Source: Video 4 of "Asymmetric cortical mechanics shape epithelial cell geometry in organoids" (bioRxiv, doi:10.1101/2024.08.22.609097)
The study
The authors grow MDCK II (dog kidney epithelial) cells in Matrigel as cysts, a single cell layer around a fluid-filled lumen. They measure actin and myosin at the apical (lumen-facing), basal (outer, matrix-facing) and lateral cortices and compare cell shapes with simulations.

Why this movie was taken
It belongs to a set of laser cuts of the apical, basal and lateral cortex, used to probe mechanical stress there; this one shows the basal cortex. Live 5-day-old cysts, no drug treatment mentioned. Six panels (two rows of three) show representative examples, each with its own clock in ms. Single grey channel: the video legend says actin-GFP, but the matching figure legend says MRLC-GFP (myosin regulatory light chain) for basal cuts, so the marker is unsure. Ablation used a pulsed 800 nm laser on a confocal microscope. Frames are about 0.24-0.26 s apart, 40 frames; clocks run from 0 to 9360 or 10140 ms depending on the panel. Whether 0 ms is before or just after the cut is not stated. Scale bars 5 µm.

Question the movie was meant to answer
How does the labelled basal cortex respond, if at all, to a local laser cut, and how fast?

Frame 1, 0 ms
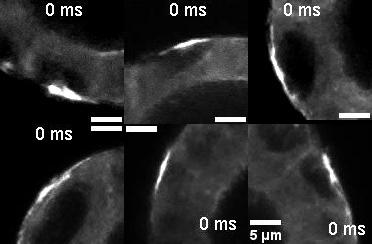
Each panel shows part of an MDCK cyst wall, a single epithelial layer whose basal side faces Matrigel and whose apical side faces the lumen. Beneath the basal membrane, actin filaments form a cortex that is linked, in other epithelia, to the matrix through integrin adhesions. Myosin II pulls on those filaments, and its activity depends on phosphorylation of the regulatory light chain. If the network carries tension, cutting it should make the severed ends spring apart within seconds, with initial speed reflecting tension relative to friction. Little recoil could mean low tension or firm anchorage to the matrix.

At 0 ms, the basal cortex is strongly uneven: the GFP marker concentrates in tapered bands roughly 5 to 10 µm long, while neighbouring basal cortex is much thinner and dimmer. These bands are probably actomyosin bundles resembling stress fibres, seen edge-on. Several hug the outer side of a dark oval, probably a nucleus excluding the marker. Diffuse cytoplasmic signal suggests an unassembled pool. Apical and lateral borders are faint here, whereas actin-GFP in the same study's other movies is brightest apically, so the marker is probably MRLC, myosin II's light chain, although the legends disagree. No band shows an unmistakable cut; the uneven stretches in the lower-left cell could be natural, so this frame serves only provisionally as the intact state.

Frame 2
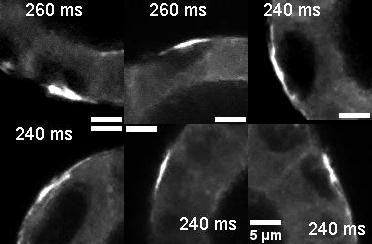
The basal cortex holds steady over this first quarter second. In all six cyst walls the actin or MRLC bands keep their length, position and tapered ends, and no gap opens in any of them. The notch in the thick band of the upper-left cell was already there at 0 ms, so it is not a new cut.

This stillness does not mean the bundles are slack, because a contractile bundle whose pull is balanced by its anchors also stays still until something breaks. Nor would turnover be expected to show yet, since cortical actin and myosin in other cells exchange over seconds to tens of seconds. Most likely the laser has not yet fired, making these two frames a baseline for later displacement. If the cut did precede 0 ms, the severed ends have not moved visibly apart in this interval, but nothing here identifies a cut site.

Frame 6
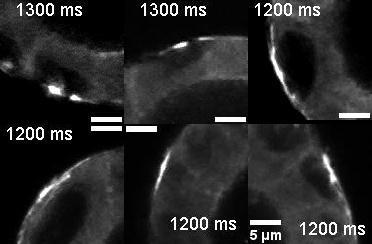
The basal bundle is now severed in the top-left and top-middle cyst walls, where each band was intact at 1040 ms and by 1300 ms is split by a dim gap of about 1.3 and 2 µm. Such an abrupt loss at one spot fits laser ablation, whereas actin or myosin turnover would normally be slower. This supports the earlier reading that the first frames were a pre-cut baseline in these two cells.

The gap alone does not measure tension: it combines destroyed cortex, probably some bleached GFP, and any recoil within that 260 ms. The top-middle bundle does seem to have sprung open, because the far end of its smaller fragment now lies about 0.4 µm farther from the cut. The top-left fragments show no such jump. In both walls the basal surface beside the cut also steps about 0.1 µm outward, toward the matrix, as if the intact bundle had been holding it in, though this is less than one pixel. Further widening would be the clearer sign of released tension. The other four bundles remain continuous at 1200 ms, probably not yet cut.

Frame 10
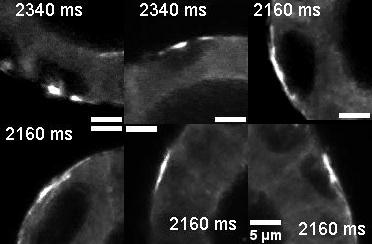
The two severed basal bundles now recoil: over the second after the cuts, the gap grows from about 1.3 to 1.5 µm in the top-left wall and from about 2.0 to 2.3 µm in the top-middle wall. The ends therefore pull apart steadily and slowly, by a few tenths of a micrometre, after most of the gap had opened within one frame. Bleaching would remove marker without moving the ends, so the bundles were probably severed and under tension. The slow phase resembles the viscoelastic retraction of cut stress fibres in other cells, where actomyosin crosslinking adds drag (PMC4559901). Myosin still pulling inside each fragment could contribute.

Neither gap refills appreciably; at most a faint signal returns. Soluble GFP-tagged protein could diffuse back within about a second, so what is missing is probably the filament-bound pool. No bright ring of new actin or myosin forms at the edges, although repair recruitment often takes longer. The other four bundles remain continuous and serve as uncut comparisons so far.

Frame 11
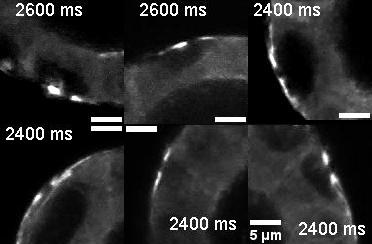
The remaining four basal bundles are now severed, each continuous at 2160 ms and split by 2400 ms, so they were indeed pre-cut comparisons until now. Their new gaps span roughly 1.6 to 2.1 µm, similar to the first two. Six cells losing the marker this abruptly, in one spot each, points to the laser rather than spontaneous rupture.

All four bundles spring apart as they are cut. Landmarks on the surviving cortex on either side of the gap jump away from it by about 0.5 to 0.9 µm in total within one 240 ms frame, most in the lower-left wall, while they had not moved measurably before. This fast recoil means the bundles stored tension along their length, and that anchorage did not hold them fixed. The basal surface also steps outward toward the matrix by about 0.2 µm in the top-right, lower-left and lower-middle walls, and hardly at all in the lower-right. Tension in a curved basal cortex presses inward, so losing it would let internal pressure push the wall out. Ablated material still accounts for much of each gap.

In the two earlier cuts, the gaps change little over this single frame.

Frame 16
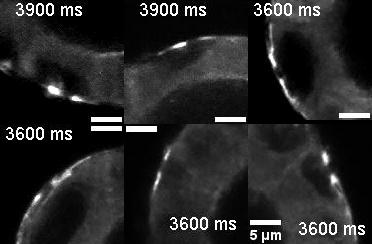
The severed basal bundles keep retracting, more slowly than at the cut. In the 1.2 s since the last four cuts, their gaps each widen by another 0.1 to 0.2 µm, and the top-middle gap, cut 2.6 s ago, reaches about 2.5 µm. The top-left gap has nearly stopped at about 1.6 µm. The response thus has two parts: a jump within a quarter second, then a creep over seconds. That is what a tensed viscoelastic cable does when friction with matrix adhesions, crosslinks and cytoplasm resists its shortening. Myosin inside the fragments could also drive part of the creep, and the movie cannot separate the two.

The cells do not form blebs at the gaps. In other cells, cutting cortex under pressure can raise a bleb within seconds; here remaining cortex, membrane attachment or the surrounding matrix may resist it. The small outward step of the basal surface persists without growing clearly. The gaps still do not refill, fitting loss of filament-bound marker, with repair or exchange not yet detectable.

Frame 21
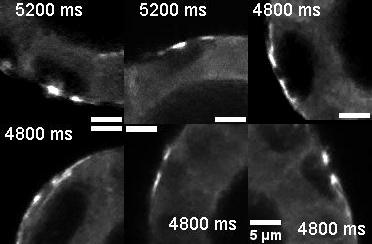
The severed basal bundles are still opening, about 4 s after the first two cuts and 2.5 s after the other four. The top-middle, top-right, lower-left and lower-middle gaps each gain roughly another 0.1 µm, while the top-left and lower-right gaps hardly change in this interval. The opening is slowing, as expected when stored tension is spent against friction.

The fragments do not all retract in the same way. The lower fragment in the lower-left wall and the smaller fragments in the two earlier cuts slide away from the gap largely as units. In the lower-middle and lower-right walls the cut ends draw back while the far ends hold nearly still, so the fragments shorten. Uneven anchorage to the matrix along the basal surface could explain both behaviours.

The marker does not build up at the cut edges, so no local actin or myosin repair response is detectable. The absent refilling is weak evidence, because filament-bound actin and myosin commonly take longer than this to exchange.

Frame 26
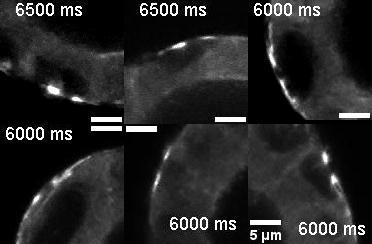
The severed basal bundles continue to relax. About 5 s after the first two cuts and 3.6 s after the other four, most gaps have gained roughly another 0.1 µm; the top-middle gap is now about 2.75 µm wide and the top-left one about 1.7 µm. Tension is thus still being dissipated seconds after cutting, which a bundle clamped rigidly at the cut edge would not show. No gap visibly fills with actin or myosin beyond a faint trace in the two earliest.

The fragments keep their tapered form and most of their brightness, so the loss of marker does not spread from the cut. The pieces are probably held together by crosslinks rather than depending on an unbroken bundle.

The cells likewise keep their basal curvature and wall thickness, apart from the small outward step at the cut. One local cut therefore does not strongly reshape them on this timescale, probably because uncut cortex, neighbouring cells and matrix share the load.

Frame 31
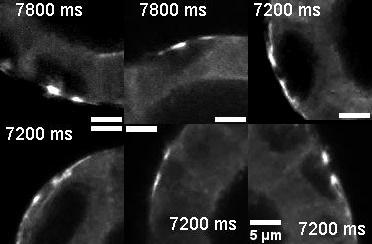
The severed basal bundles creep only slightly now, about 6.5 s after the first two cuts and 4.8 s after the other four. The top-right, lower-left and lower-middle gaps still gain just under 0.1 µm each, while the two earliest gaps and the lower-right one have almost levelled off. The early cuts may be approaching a new balance in which the remaining tension in each fragment is carried by its attachments to matrix, membrane and neighbouring cortex.

The gaps also remain depleted of marker, and none acquires a bright rim, so the cells have not visibly rebuilt or reinforced the cut cortex. In other cells, cortical repair can take tens of seconds, so its absence here does not show that the cells fail to respond.

The creep cannot by itself tell passive elastic recoil from continued myosin contraction of the fragments. Inhibiting myosin just before cutting would separate them, and weakening adhesion would test how much friction with the matrix slows the opening.

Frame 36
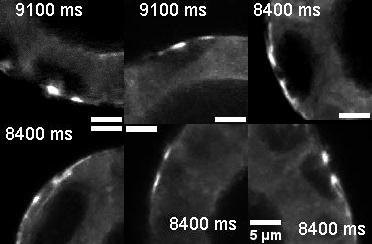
The severed basal bundles are close to rest, about 7.8 s after the first two cuts and 6 s after the other four. Only the top-right and lower-middle gaps still widen, by about 0.1 µm each. In the lower-middle wall, the cut end of the fragment below the gap goes on drawing back while its far end holds nearly still, continuing a gradual shortening since the cut rather than starting one now. Its dimming probably exaggerates the effect, but the gap still widens after allowing for that, so slow recoil or myosin-driven contraction of this fragment is likely. The gaps do not refill with actin or MRLC.

The cut cells also keep their diffuse cytoplasmic signal, and the dark, probably nuclear, regions stay well defined. The laser therefore probably did not open a large, lasting hole in the plasma membrane, although a small, quickly resealed wound would go unseen. The lack of blebs is then more likely to reflect support from membrane, remaining cortex and matrix than loss of pressure through a leak, but pressure was not measured.

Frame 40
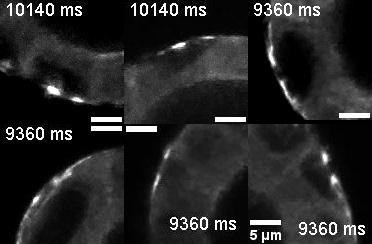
The severed basal bundles end the recording wider apart than just after cutting, about 8.8 s after the first two cuts and 7 s after the other four. Since their first cut frames, all six gaps have opened by a further 0.35 to 0.85 µm, most in the top-middle wall, and now measure about 1.7 to 2.9 µm. None has closed or clearly refilled.

The basal cortex therefore responds in two steps: in most walls a jump within about 0.25 s, then slowing retraction over several seconds. This is how a contractile network under tension behaves when crosslinks and adhesions add friction. Bleaching without severing cannot explain it, because the facing ends move apart. The early jump could include some mechanical disturbance from the laser itself, but the slow phase is harder to explain that way. Actin or myosin repair, if the cells mount it, probably takes longer than this recording. The nearly unchanged cell outlines suggest that one cut bundle is not needed to hold overall basal shape over several seconds, although its loss let the wall move slightly outward.

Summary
MDCK cyst cells carry basal actomyosin bands, probably resembling stress fibres, at the matrix-facing surface. In other cells, myosin II tensions such bundles, while crosslinks and integrin adhesions anchor them, so a cut through a tense bundle makes the ends spring apart. The marker is probably MRLC, because it is strong basally and faint apically, the reverse of actin-GFP in the study's other movies; the legends disagree.

All six bands stayed continuous at first. Two (top left and top middle) were cut between 1040 and 1300 ms, and the other four between 2160 and 2400 ms, leaving gaps of about 1.3 to 2.1 µm. In the last four walls, landmarks beside the cut jumped apart by about 0.5 to 0.9 µm within one frame. All six gaps then widened by a further 0.35 to 0.85 µm at a slowing rate, some nearly levelling off, up to 10140 ms in the first two and 9360 ms in the others. Some fragments slid as units and others shortened. No gap clearly refilled, and no bleb formed. Neighbouring cortex, adhesions and matrix probably slow the retraction and share the load.

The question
The movie answers it: the basal cortex recoils when cut. It does so in two phases, a jump within about 0.25 s in most walls and a slower opening over several seconds in all, as expected for a viscoelastic network under tension. The key frames are 1040 to 1300 ms for the first two cuts and 2160 to 2400 ms for the others; 3900/3600, 6500/6000 and 10140/9360 ms show the later widening. In the companion apical movie, cuts leave gaps that hardly widen, which suggests higher basal tension, provided that friction and marker differences do not explain it.

The movie cannot give absolute tension, or separate elastic recoil from myosin contraction of the fragments. The width of cortex destroyed by the laser and the true initial speed are also unknown. Faster imaging, myosin inhibition and a confirmed marker identity would help.

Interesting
1. Several basal bands lie directly outside dark, probably nuclear, regions. They might brace or flatten the nucleus, or gather where it presses on the cortex. The association is moderately clear in these chosen examples, but its function is a guess. A nuclear stain, 3D counts and nuclear shape after cutting or myosin inhibition would test it.

2. The gaps stay depleted for at least 7 s despite a diffuse cytoplasmic pool. Slow exchange may suffice: in the study's bleaching movie, one basal actin spot regained only about 15% of its lost signal in 5 s and about 40% in 40 s. Loss of assembly sites is also possible. The persistence is clear, the cause is not. Matched bleaching and cutting of the same marker, followed for minutes, would separate the two.

3. When the bundle is cut, the basal surface beside it steps outward by about 0.1 to 0.2 µm within one frame, most clearly in the top-right, lower-left and lower-middle walls. Basal tension may normally press the curved wall inward against lumen or cell pressure. The shift is about one pixel, so confidence is moderate. Cutting after draining the lumen, with a membrane marker, would test it.

